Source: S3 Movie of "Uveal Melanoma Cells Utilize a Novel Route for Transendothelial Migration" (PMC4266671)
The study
The authors add human uveal melanoma cells to cultured monolayers of primary human dermal microvascular endothelial cells, grown on soft fibronectin-coated polyacrylamide hydrogels, and film how the melanoma cells interact with and cross the endothelial layer.

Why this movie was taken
To follow the shape, actin and depth of melanoma cells (OCM-1A line) on the monolayer. No blocking antibody or knockdown is mentioned for this movie. The melanoma cells express tdTomato-F-tractin, a marker of actin filaments; the endothelial cells are seen by DIC. Upper row, left to right: F-tractin (grey), DIC, and merged, with F-tractin pseudocoloured by intensity. The strip at lower left appears to be an x-z (side view) slice of the F-tractin signal, as in the matching figure; it is blank in the last frame. Laser-scanning confocal, 60x objective, one frame per 20 s, 337 frames (about 112 min if none were dropped). No clock is visible in the frames checked, and the time since the cells were added is not stated. Scale bar 25 µm.

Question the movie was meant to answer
How do the shape, actin and position of a melanoma cell change over time relative to the endothelial monolayer?

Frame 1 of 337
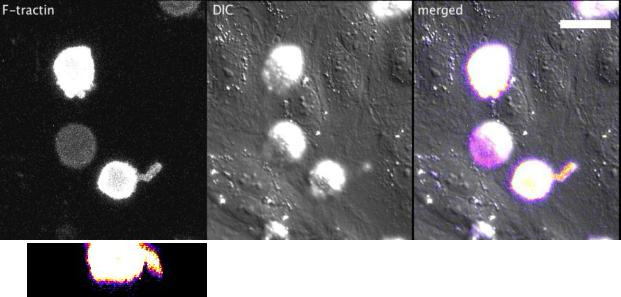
Uveal melanoma cells have been placed on a living endothelial barrier, and the question is how one attaches, changes shape and enters or crosses it. In DIC the dermal microvascular endothelial cells lie spread and flat, with granular cytoplasm around their nuclei and no obvious gap. Endothelial cells normally seal such a sheet with VE-cadherin junctions and anchor it through integrins to matrix, here fibronectin on a soft gel. In other systems, tumour cells adhere, probe with actin-driven protrusions or blebs, then either pass beneath the sheet or first wedge themselves between neighbouring endothelial cells in the same plane, as melanoma cells can do (PMC4183660, PMC6433661).

The melanoma cells are still at the start of that sequence. They are round, about 20 µm across and highly refractile, so they probably sit largely on top of the monolayer with little adhesion. The brightest cells are saturated, which hides how their cortical actin is arranged; the dim, smooth neighbour probably just expresses less F-tractin.

One round cell has already broken symmetry, extending a single bent, F-tractin-positive process roughly 12-14 µm long. In the side view it arches down beside the body, presumably toward the endothelium, so it may be a probing protrusion, though one frame cannot show whether it is growing or retracting. The uppermost cell has a knobbly edge suggestive of blebs.

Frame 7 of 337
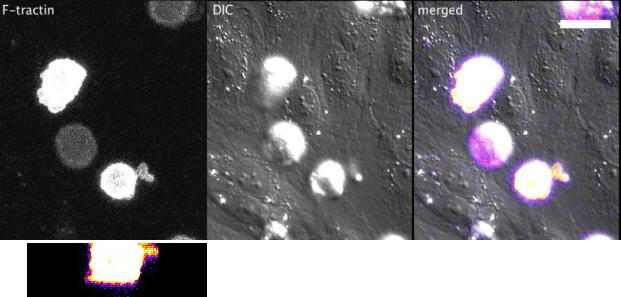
The melanoma cells are deforming their cortex within tens of seconds, while the endothelial sheet beneath shows no change. Over about 2 min, the uppermost cell elongates, tilts and shifts roughly 10 µm, fastest in the last 40 s. Rounded lobes now bulge from the side it is moving toward. They look like blebs, which form in other cells when actomyosin pressure pushes out membrane that is poorly held by the cortex. The dim neighbour stays put, so stage drift is unlikely, but weakly attached cells can also roll or be carried by moving medium, so active crawling is not established.

The round cell's process first shortens, then kinks and swings around its narrow neck. Its brighter F-tractin edges suggest a cortex-lined tube or linked blebs, probably flexible and free at the tip. It now sits high beside the body in the side view, which weakens my suggestion that it was probing the endothelium. The body's base looks flatter, possibly early adhesion, but there is no sign of crossing.

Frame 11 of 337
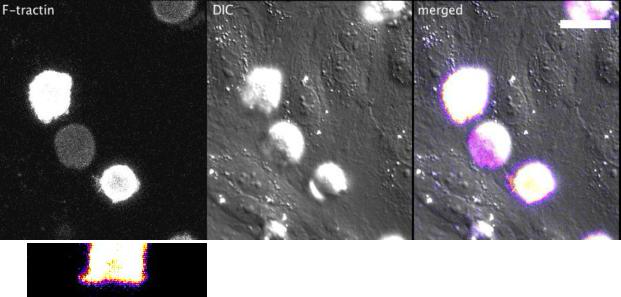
The round melanoma cell is starting to build actin low on one side while its free process swings about on the other. The process first swings and lengthens to about 16 µm over 40 s, then leaves only a pointed stub 20 s later. That loss is too abrupt to separate true retraction from a swing out of the imaged plane or breakage. A short, ragged F-tractin fringe then appears on the opposite side, and the side view shows a foot widening there at the flat base. This is probably early spreading on the endothelium, which strengthens the adhesion reading. The base has not clearly deepened, so nothing indicates crossing.

The uppermost cell moves about another 8 µm toward its former lobes, which smooth out within 40 s. Blebs filling with cytoplasm as actin re-forms beneath their membrane could explain this. The steady direction would fit active movement, but rolling or passive drift would look the same. The endothelial sheet shows no visible opening.

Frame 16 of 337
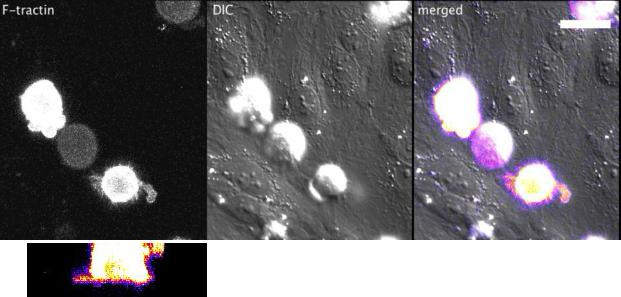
The round melanoma cell is now spreading onto the endothelium while still carrying a free process. Its low F-tractin fringe grows from about 3 to 6 µm over 100 s. In the side view this becomes a thin, flat foot at base level, as expected if actin polymerization pushes out a lamella and new adhesions hold it. Short spikes also appear around the cell. The foot extends sideways without clearly deepening, so the cell is spreading at the level of the sheet, and crossing is not shown.

The process reappears on its former side, first high in the side view as a loop, then bent outward. It had probably swung out of plane, though regrowth is possible.

The uppermost cell advances another 8 µm or so and renews lobes at its front. Some look dim at first, then saturate within about 20 s, consistent with cortex re-forming inside blebs, although movement into focus could contribute. Repeated front-biased blebbing would fit active motility, though rolling or drift remains possible. The endothelial sheet shows no visible response.

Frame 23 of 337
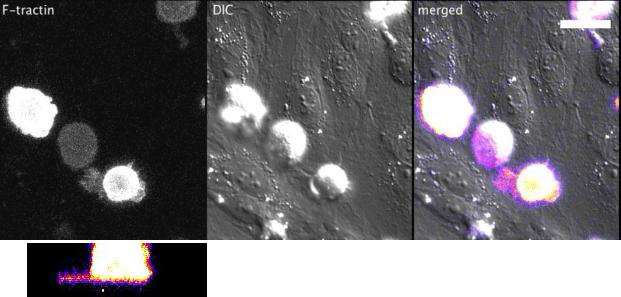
The round melanoma cell is committing to one side, spreading further over the endothelial sheet as its free process shortens. Its low F-tractin fringe lengthens from about 6 to 12 µm in 140 s and broadens into a dim, ragged sheet. The side view shows this foot lengthening at a constant level. That fits a lamella pushed out by actin polymerization and held by adhesions. There is no sign of descent, although the strip cannot show whether its edge lies on or just under an endothelial cell.

On the opposite flank, the process shrinks to a small knob within about a minute, then becomes a broad lobe against the body. It has probably retracted or folded back. Another dim melanoma cell at the edge now shows a refractile process about 10 µm long, which swings as it lengthens.

The uppermost cell turns and moves about 6 µm away from its neighbour, leaving knobs on its trailing side. This weakens my case for front-biased blebbing, so rolling remains possible. The endothelium shows no visible gap.

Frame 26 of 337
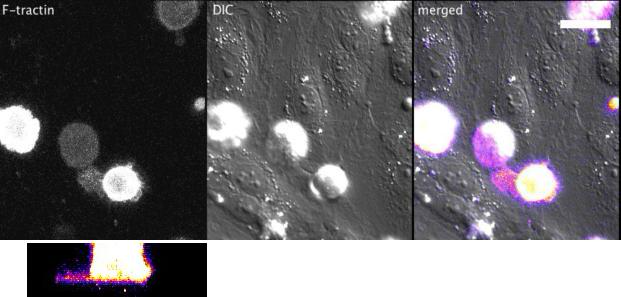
The round melanoma cell is holding its foothold on the endothelium and filling it out rather than pushing much further. Over about 60 s its lamella gains only 1-2 µm at most, while its ragged, spiky edge becomes rounder and its speckled F-tractin more even. This probably reflects actin filling between early protrusions as adhesions stabilise them. The side view keeps the foot at the same level, so there is still no crossing. The opposite lobe shrinks to a narrow, ruffled rim, which supports the process having been taken back into the body.

The uppermost cell moves about 11 µm away from its neighbour, changing outline every 20 s and raising a rounded lobe on its trailing side before rounding up. Such speed, without a spread lamella or consistent leading edge, suggests weak attachment, with rolling or drifting plus blebbing more likely than crawling. Its neighbour barely moves, and the endothelial sheet shows no visible opening.

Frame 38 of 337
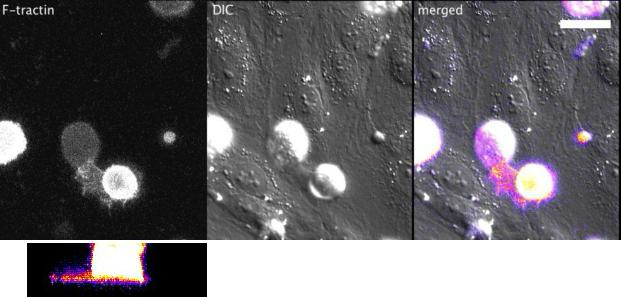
The round melanoma cell is spreading again after its brief pause, anchoring itself over a wider area of the endothelium. Over 4 min its lamella widens around the base into a ragged, spiky fan and advances about 2 µm. A straighter edge spans from the body to speckled F-tractin beside and under the margin of the dim neighbour, perhaps under tension between adhesions. The side view shows a longer, brighter foot at the same level, so actin is probably accumulating in the lamella without measurable descent. A small far-side lobe appears and vanishes, so blebbing continues alongside spreading.

The bright rounded cell shifts about 8 µm further out of the field within 40 s, then mostly stops while small lobes come and go. A small F-tractin-positive body, perhaps a shed fragment, travels about 23 µm in the same general direction. Their shared heading suggests moving medium carries loosely attached material, so the bright cell's travel was probably largely passive. The dim cell's beaded process swings and separates in the image; it may have broken off, or its neck may be out of plane. The endothelial sheet shows no clear opening.

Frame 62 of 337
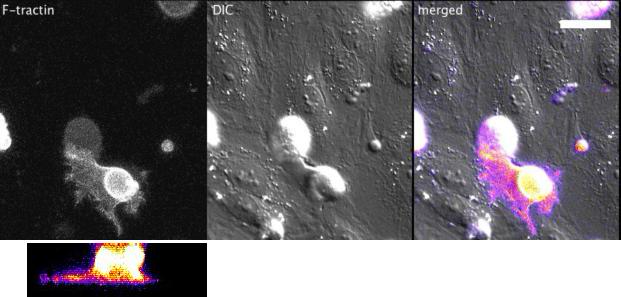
The round melanoma cell is converting from a perched sphere into an anchored, spread cell. Over 8 min its F-tractin lamella widens into a multi-lobed fan and, from about the third minute, sends out one tapering process reaching roughly 8 µm past the fan. Actin polymerization probably drives both. An F-tractin-rich band builds by the dim neighbour, continuous with an increasingly concave edge, strengthening the case for tension between adhesions.

The fan also spreads across the granule-rich side of the adjoining endothelial cell, where its overlap grows from about 20 to 110 µm². The granules there stay sharp and move less than 2 µm, and the fan adds almost no relief, so it is very thin and could lie over or under that cell. In this study's companion movie, F-actin-rich protrusions are described as transiently probing beneath the monolayer.

The body dims from saturation to a distinct cortical ring, loses refractility and fades toward its top in the side view, probably because it flattens as material enters the lamella. The foot lengthens at the same level.

The dim edge cell's beaded process drifts about 25 µm away from its parent cell, so it has probably broken off.

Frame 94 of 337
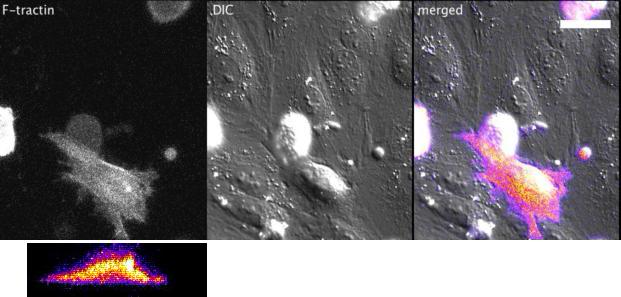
The melanoma cell collapses from a mound with a rounded body into a low, spread cell over nearly 11 min. Its cortical ring persists for about 5 min, then fades into a speckled sheet. In the side view, the tall body sinks to a dome tapering into the lamella. The dim neighbour keeps its brightness, so this is not bleaching; cell volume and cortical actin are probably redistributing sideways as spreading adhesions outcompete cortical tension.

F-tractin sharpens into a straight line along the once-concave edge, probably an actin bundle under tension. In line with it, an arm advances roughly 13 µm past the dim neighbour, which stays round. On the other flank, the fan's overlap with the granular endothelial cell peaks near 135 µm² after about 5 min, then falls to about 95, so these protrusions are exploratory. As they begin to withdraw, a dark line appears beside the arm at that endothelial cell's margin, perhaps its border being opened or lifted.

The base stays level, so the lower top reflects flattening; whether the cell is over, under or between endothelial cells is still open. The beaded fragment drifts on from its parent cell and comes up beside the dim neighbour.

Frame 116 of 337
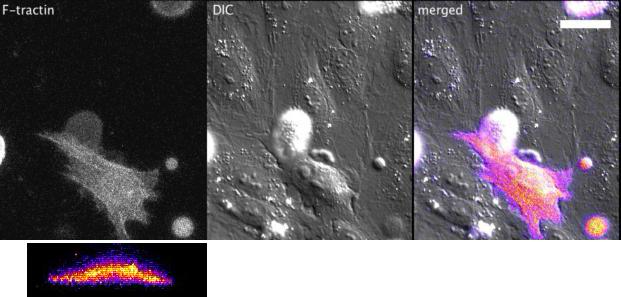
The melanoma cell is finishing its collapse into a thin, polarised cell and is probably beginning to settle alongside an endothelial cell. Over about 7 min the body loses most of its remaining DIC relief, and in the side view the asymmetric hump subsides into a shallow arch. The long arm nearly holds its position while the opposite edge gains about 2 µm. The flank between them changes from a ragged fringe to smoother concave arcs ending in points, probably because contractile actin pulls the membrane inward between adhesions.

The dark, jagged ridge lengthens along the edge of the granular endothelial cell, whose granules lie directly against it, so it is probably that cell's margin. Meanwhile, F-tractin overlap beyond it shrinks from about 95 to 70 µm². This fits a melanoma cell drawing in probing lamellae and wedging itself against the endothelial edge, although a margin merely indented from above could look similar.

The straight F-tractin bundle fades though its edge stays taut. A round, nucleus-like outline becomes visible in DIC, but either cell could own it. The foot's ends stay nearly level. A rounded F-tractin-positive body drifts in, apparently unattached, and the beaded fragment lodges between the melanoma cell and its dim neighbour.

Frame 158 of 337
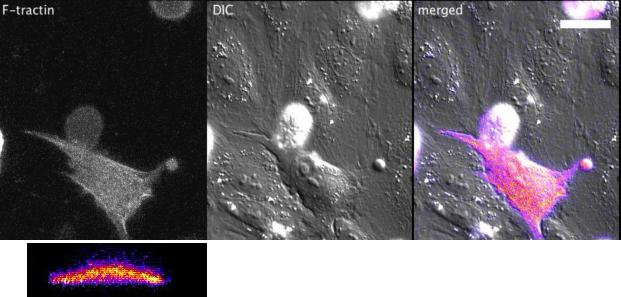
The melanoma cell has largely stopped flattening and is now reshaping its outline, fitting one flank to an endothelial edge and concentrating its reach into a few arms. Over about 14 min the arm past the dim neighbour lengthens by roughly 6 µm, mostly in the first two-thirds, then nearly holds. The opposite corner narrows and reaches a small, nearly stationary F-tractin-positive body, though overlap cannot be distinguished from attachment. On the far flank most jagged points disappear, and F-tractin overlap with the granular endothelial cell falls from about 70 to 40 µm². Actin probably keeps extending the arms while contractility pulls in poorly anchored lamella.

The dark border along that flank is now continuous and sharp, with endothelial granules on one side and melanoma F-tractin mostly on the other. It is probably a melanoma-endothelial boundary, as expected if the cell is inserting beside the endothelial cell rather than burrowing beneath it.

The side-view arch changes little in height and its ends move by less than half a micrometre. The nucleus-like outline with round inclusions stays within the F-tractin footprint, probably making it the melanoma nucleus. The dim neighbour remains round.

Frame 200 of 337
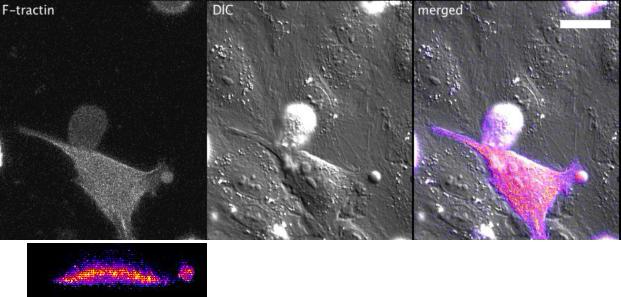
The melanoma cell is consolidating its anchors, and its outline is becoming a taut, three-cornered shape that probably fits alongside the adjoining endothelial cell. Over 14 min the arm past the dim neighbour gains only about 4 µm. The jagged far flank smooths into a concave edge, and F-tractin overlap with the granular endothelial cell falls from about 40 to under 10 µm², so flank and endothelial margin now run almost exactly together. Side-by-side insertion would explain this; a thin overlap in either direction could escape notice.

F-tractin streaks run into the tapering process, probably actin bundles carrying tension to that corner. At the third corner, a small ruffled edge spreads around the F-tractin-positive body, so actin is probably still protruding there.

That body moves about 6-7 µm and enters the side-view slice, where its centre sits above the cell's thin edge. It probably rests on the surface. The arch lowers only slightly while its base stays level.

The dim neighbour becomes pear-shaped toward the contact. The refractile lobes beside it are probably the beaded fragment shifting about, and it moves across the junction between the two cells near the end.

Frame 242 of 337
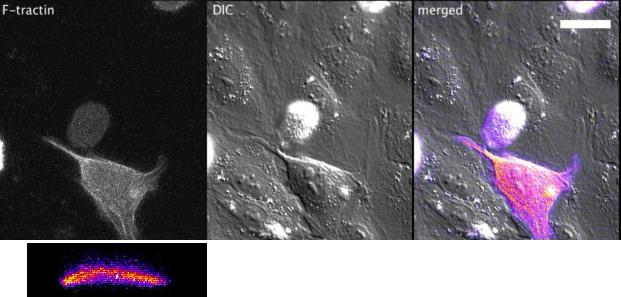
The melanoma cell is giving up part of its longest anchor while its far flank stays aligned with the endothelial margin. Over 14 min the arm past the dim neighbour, which had only advanced or held since it formed, shortens by about 13 µm, mostly in the second half and fastest in the last third. It thins as its base brightens for F-tractin, probably because actomyosin tension outlasts weakening tip adhesions. At the third corner, the ruffle narrows into a curved hook, so protrusion and retraction now occur at different ends. The dark border between the flank and the granular endothelial cell persists.

The small round body stays at that corner for about 9 min, then travels roughly 18 µm across the cell, briefly forming a bump on top of the side-view arch. It was therefore not firmly attached; drift or rearward surface flow could carry it. The arch's base sits perhaps half a micrometre lower, most clearly at the arm end, which is too little to separate settling from focus drift.

The neighbour rounds up again, and the beaded fragment beside it drifts off across the granular endothelial cell, confirming loose material rather than blebs.

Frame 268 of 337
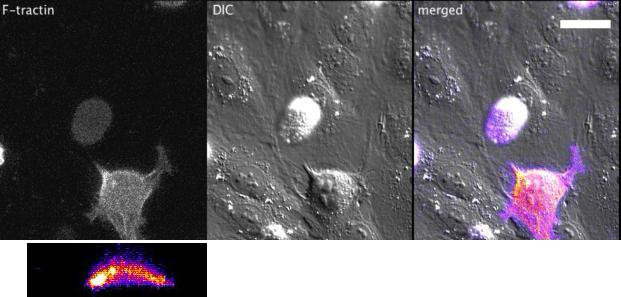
The melanoma cell loses its longest anchor and pulls back, and the endothelium is continuous again in its wake. Over about 9 min, the arm past the dim neighbour collapses almost completely, mostly in the first 4 min. It ends as a short F-tractin-bright rod overlapping the body, then a compact spot at the arch's upper surface that gradually fades. The tip adhesions probably let go under actomyosin tension, and the arm recoiled onto the cell.

As the flank retreats about 10 µm, a thin paired ridge appears along the vacated ground. It starts near the dim neighbour and lengthens to keep reaching the melanoma corner. This is probably a border between two endothelial cells re-meeting where the melanoma cell had lain, which supports insertion between them; a border merely hidden beneath the melanoma cell and now uncovered is the alternative. No open gap is left.

The old arm base becomes a thick F-tractin-rich edge, as in a contractile rear, and the arch becomes taller, which explains the regained DIC relief. The nucleus-like outline moves with the body, confirming it as the melanoma cell's. The opposite process extends about 6 µm, and a ragged fringe appears low on the retracting flank.

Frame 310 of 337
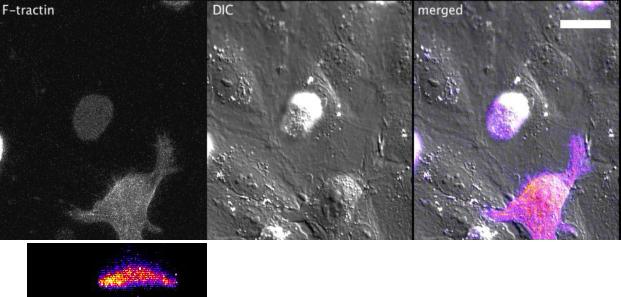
The melanoma cell is re-anchoring after losing its long arm, flattening again and sending protrusions to new places. Over 14 min the ragged flank fringe becomes a narrow process whose tip advances about 9-10 µm, while the opposite process broadens and extends roughly 6 µm. Actin polymerization probably drives both. The last stub of the old arm vanishes within about 2 min, and the thick F-tractin-rich edge behind it thins and then becomes diffuse, suggesting that rear contraction relaxes as the new adhesions take load.

In the side view that end draws in about 4-6 µm more, its bright patch dims and the arch lowers over a nearly level base. The body loses DIC relief again, tracking its height, so thinning explains the fading. The endothelial-looking line left behind the old flank persists but becomes fainter, with continuous cytoplasm on both sides, as expected if the border is settling.

A spiky ridge, probably an endothelial margin, shifts roughly 10 µm to lie beside the extending arm, somewhat more in the second half. This may be junction remodelling near the melanoma cell or independent endothelial movement; no clear gap opens. The dim neighbour stays round.

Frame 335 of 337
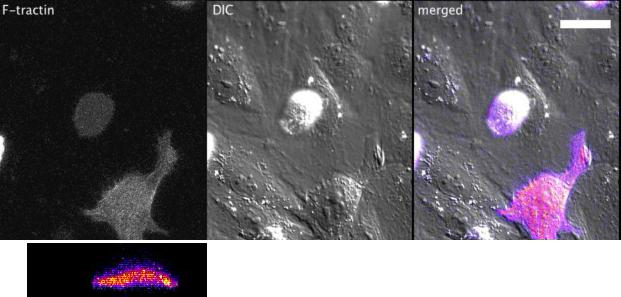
The melanoma cell is again shifting its hold between corners, giving up the newer narrow process while keeping the broad arm on the opposite side. The narrow process holds for about 3 min, then shortens by about 7-8 µm over the last 5 min, ending as a stubby point. Its new adhesions probably failed under actomyosin tension, so my suggestion that they were taking load held only briefly. The arm's tip moves only a micrometre or two as its ragged end smooths.

In the side view the rear end eases outward by 2 µm at most, its bright F-tractin patch spreads out, and the arch stays low over a level base. This fits continued relaxation and flattening, with no further descent.

The spiky ridge moves about another 5 µm toward the body and compacts into a lens shape that overlaps the arm's edge, perhaps a folded endothelial margin; which cell lies above is unclear. No gap appears where the process withdrew. Spreading and repeated re-anchoring are clear, and lying between endothelial cells remains the likelier position, though unproven.

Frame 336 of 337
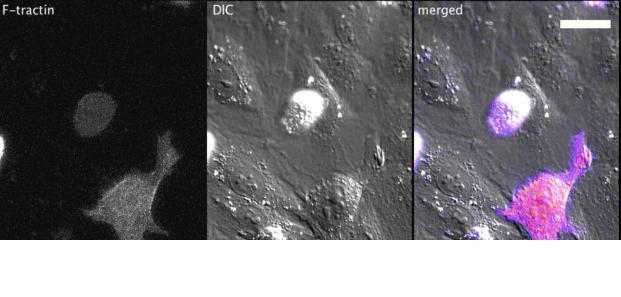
The melanoma cell holds its spread, cornered shape over these 20 s. The broad arm, the stub of the narrow process and the third corner stay in place to within about a micrometre, so the recent retraction has at least paused. Its remaining adhesions are probably balancing actomyosin tension for the moment. F-tractin looks slightly more continuous along the taut concave edge below the arm, which would fit a contractile bundle, but this is close to frame-to-frame noise. The dim neighbour stays rounded, with only a slight change in its outline and surface texture, and is still unspread.

The endothelial sheet shows no new opening, and the lens-shaped structure still overlaps the arm. The side view is blank here, so its missing signal says nothing about depth, which is last known from the low arch of the previous frame. The cell has clearly spread and re-anchored; insertion between endothelial cells is probable from the earlier frames, but passage beneath them is not shown.

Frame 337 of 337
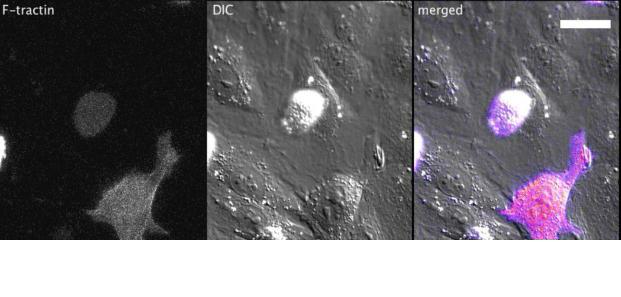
The melanoma cell ends the movie spread and cornered, with no clear change over these last 20 s. The broad arm and third corner hold their positions. The faint tip of the narrow process may be about half a micrometre shorter, too little to say that retraction has resumed. The F-tractin line along the taut concave edge looks softer again, so the added continuity I noted one frame ago was probably flicker rather than a strengthening bundle. Adhesions and actomyosin tension are probably still close to balance. The dim neighbour remains rounded, and the endothelial sheet shows no new opening.

With the side view still blank, this frame adds nothing about depth. Over the whole movie, the cell went from a blebbing sphere to a thin, polarised cell that repeatedly built and lost anchored arms, while its base shifted downward by only about 1-1.5 µm. Thin endothelial margins may be no thicker than that, so a nearly level base does not exclude entry into the sheet. One flank fitted itself to an endothelial edge and left a border behind when it withdrew, so insertion between endothelial cells is the likeliest reading, but it remains unproven without an endothelial marker.

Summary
Melanoma cells on an endothelial sheet can replace a round, tense cortex with adhesions and a spread actin network, and then probably fit themselves between endothelial cells. At first the tracked cell is a refractile sphere with a mobile F-tractin-positive process. By about 3-5 min a thin foot grows from its base, and by 7 min the process is retracting. From 12 to 25 min the foot widens into a fan that overlaps the adjoining granular endothelial cell by up to about 135 µm². Between about 20 and 38 min the body sinks into a low arch, probably because cortical actin and volume move outward as adhesion overcomes cortical tension.

The overlapping lamellae then withdraw, and by 66 min one flank runs along a dark endothelial margin. Arms extend, with taut, concave edges between them consistent with contractile actin. The longest arm lengthens or holds until roughly 66 min, then shortens and collapses by about 84 min. As the flank retreats, a thin endothelial-looking border extends in its wake and no gap is left. The cell flattens again by 103 min as other processes extend, and one of these shortens by 111 min. The dim neighbour never spreads. Another bright cell and loose fragments travel the same way early on, so their movement is probably largely passive.

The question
The movie answers this partly. Shape and actin are clear: a round, F-tractin-saturated cell (frame 1) makes a basal foot (23), becomes a low, pointed cell (116), contracts after losing an arm (268) and ends spread with a broad arm (337). In depth, the top falls by roughly half while the base lowers only about 1-1.5 µm, gradually; focus drift could account for that. This is mainly flattening, but a thin endothelial margin may be no thicker, so it does not argue against entry into the sheet.

Position is the least certain part, because the endothelial cells carry no fluorescent marker here. The evidence favours intercalation, side by side with endothelial cells: the fan's overlap is given up (76-200), the flank and endothelial margin then coincide (210), and a border appears where the flank withdrew (251-268). In this study's companion movie with GFP-labelled endothelium, GFP signal falls by about 30% within a spreading melanoma cell's final footprint but not elsewhere, and other melanoma cells insert between endothelial cells (PMC6433661). Whether the early fan lay above or beneath the endothelium is unresolved.

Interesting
1. The border that appears behind the retreating flank suggests endothelial cells re-meet within minutes of melanoma withdrawal, which would make insertion reversible. It could instead be an intact border that was hidden beneath the melanoma cell. Confidence is moderate. Labelled VE-cadherin and endothelial membrane, imaged in z before, during and after retraction, would decide, and would also identify the spiky ridge that moves beside the arm after 89 min.

2. Losing the long arm coincides with a taller body and a bright F-tractin edge, followed by extension elsewhere. Released tension may redirect protrusion. The sequence is clear, but cause is uncertain. Laser-cutting an arm, with and without myosin inhibition, while imaging adhesions would test this.

3. The dim neighbour stays round for 112 min despite contact with the spreading cell from about 10 to 83 min. It may lack active adhesion receptors, be unhealthy, or sit over less permissive endothelium; weak F-tractin signal may be incidental. The difference is certain, but its cause is not. Viability dyes, integrin staining and many tracked cells of varied F-tractin expression would separate these.

